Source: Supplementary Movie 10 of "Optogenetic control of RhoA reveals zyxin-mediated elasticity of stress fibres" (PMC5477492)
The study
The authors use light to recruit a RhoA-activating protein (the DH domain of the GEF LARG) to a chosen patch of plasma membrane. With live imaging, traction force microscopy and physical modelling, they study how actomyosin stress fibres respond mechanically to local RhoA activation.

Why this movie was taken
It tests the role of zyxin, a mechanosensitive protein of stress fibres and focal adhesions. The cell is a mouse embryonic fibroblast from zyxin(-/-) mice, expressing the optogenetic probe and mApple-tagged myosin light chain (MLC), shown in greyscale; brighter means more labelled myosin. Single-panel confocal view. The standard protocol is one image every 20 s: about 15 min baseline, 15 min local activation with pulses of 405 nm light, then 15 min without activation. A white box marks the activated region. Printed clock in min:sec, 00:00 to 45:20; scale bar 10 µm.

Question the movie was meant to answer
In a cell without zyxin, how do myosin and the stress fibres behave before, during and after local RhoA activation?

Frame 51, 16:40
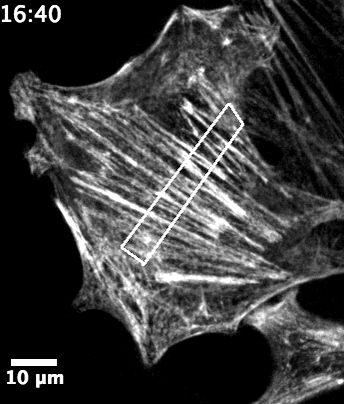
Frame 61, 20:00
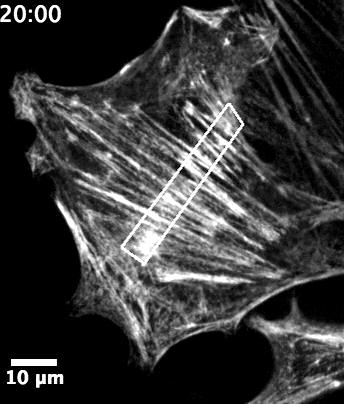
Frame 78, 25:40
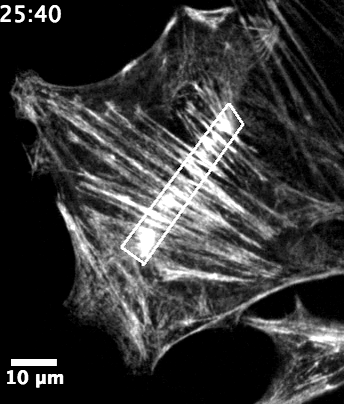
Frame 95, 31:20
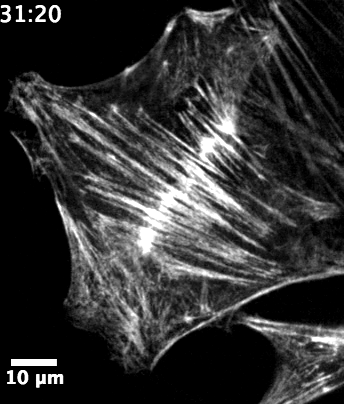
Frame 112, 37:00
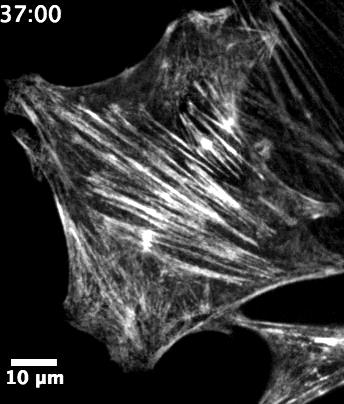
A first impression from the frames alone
A transient RhoA pulse may seed a new, lasting stress fibre in disordered cortex. Seen: before light, this spot holds scattered myosin puncta in a weak mesh. During activation it forms the most intense focus. After the light stops, the focus has a serrated outline, its teeth lining up with fine fibres. By 42:40 to 45:20 its remnant sits on a distinct fibre running through it toward the left margin, where the baseline shows only diffuse mesh and faint strands. Known: RhoA can drive formin-dependent actin assembly and myosin stacking, and contractile networks can align into bundles. Inference: the focus may act as an organising centre, aligning mesh on both sides and then dissolving into the fibre it made, so the cell keeps a structural memory of a brief signal. The notes describe the remnant lining up with a fibre, but not that the fibre may be new.

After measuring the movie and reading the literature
Myosin spot ends on strengthened, mostly older fibres
In the one zyxin-lacking cell filmed, a myosin spot made by local light activation of RhoA ends on two bands that look new, but most of their length can be traced to strands present before the light, and fibres far from the light sharpened as much.

What cannot be tested here comes first. There is no actin channel, no unilluminated control cell, no inhibitor and no second zyxin-null movie. Whether the light caused any fibre is therefore untested; the movie can show only what was there before and after, in one cell.

The first reader saw a mesh patch at the lower end of the strip become an intense focus whose remnant ends on a fibre, and proposed that the pulse seeded that fibre. The focus is real: it brightens within about five minutes of light, clips the display, shrinks to a toothed shape and is back at its pre-light mean by the end. It ends across two bands.

Of the four segments leading from it, three have a precursor before light. The two on the right are traceable in kymographs throughout, one of them being the thick lower bundle, which frays and swings up into line. The upper left one follows a faint strand already strengthening in baseline. The lower left one has almost none. Order in the left flank was also rising before light, dipped at onset and then exceeded its earlier value.

A comparison with distant parts of the same cell was run. From before light to the end, the lower left segment gained 0.43 in contrast, the 66th percentile of 288 distant segments, so nothing exceptional. One result points the other way: after light, segments near the strip sharpened by a median 0.38 while distant ones did not change (-0.01). Over the whole episode near and far gains are alike (0.28 and 0.31), so this may be recovery as diffuse myosin clears, but I could not separate that from real bundling. Two unlit mesh windows also gained no order.

Other movies give 0 of 3 for a lasting new fibre through the lit patch, although the actin cell shows a small rise in order and the rescued cell a few thin strands. None of these is zyxin-null.

The paper says activation does not make stress fibres de novo, citing a 3T3 actin cell. Fig. 5e prints this cell's end state without discussing the focus; Supplementary Fig. 5 concerns flow only. The nearest opened paper, PMC7877910, already shows myosin pulses turning cortex into fibres; PMC4714978 shows thin precursors fusing.

I conclude, at about 75%, that existing strands were strengthened and gathered, cause unproven. A seeded fibre stays possible for one of four segments, at about 8-10%.

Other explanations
1. Light-seeded new fibre with the focus as organiser: about 10%. For: the lower left segment; the local sharpening after light. Against: 3 of 4 segments are old; lower left gain is ordinary for the cell (66th percentile); 0 of 3 other movies. 
2. Cell-wide remodelling unrelated to the light makes the bands: about 10% as the sole cause, though it may well contribute. For: far gain equals near gain over the whole episode; unlit upper lamella coherency 0.23 to 0.67 and 0.57 new ridges. Against: two unlit mesh windows gained no order; order in the flank dips at light onset; distant fibres stop sharpening after light. 'Unlit' here means outside the box, not free of transmitted tension. 
3. Artefact of display, window or tracking: about 5%. For: clipping; windows placed on earlier positions shrink the order gain; tracking flags visibly old right-flank fibres as new at 0.27. Against: the bands are plain by eye.

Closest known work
Nearest: PMC7877910 (opened): stress fibres form de novo from cortex through spontaneous myosin pulses. Same idea as the reader's reading (myosin pulse turns mesh into fibre); differs in being spontaneous, mainly U2OS (MEFs also examined), preferentially under the nucleus; no match for 'optogenetic'. What is left as new: at most a light-imposed version in a zyxin-null cell, resting on 1 segment. 
PMC4714978 (opened): thin arcs fuse in flow into thicker bundles; closest to the explanation preferred here. 
PMC5067607 (opened): contraction of isotropic gels aligns fibres when attachment is anisotropic; purified proteins. 
PMC9989885 (opened): its model assumes photoactivation makes little change in the cytoskeleton. 
PMC5477492 (opened): the source, see above. 
PMC5309899 and PMC5007339: search hits only, not opened.

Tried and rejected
Fixed-window order as proof of light-induced alignment: it rose before light and is inflated by material moving in. 'New ridge' share as proof: it flags visibly old fibres, and sub-intervals (0.03 and 0.09) do not add up to the whole (0.31), so it is threshold-sensitive and used only as a comparison. Local sharpening after light as proof of seeding: it applies to near-strip segments generally and vanishes over the whole episode. A check returned nothing and was rerun in a faster form as a check. Free-orientation contrast gives higher starting values (lower left 0.32) than the fixed angle (0.16), because it also picks up noise. The apparent 8-9 px registration shift is treated as internal flow (inference).

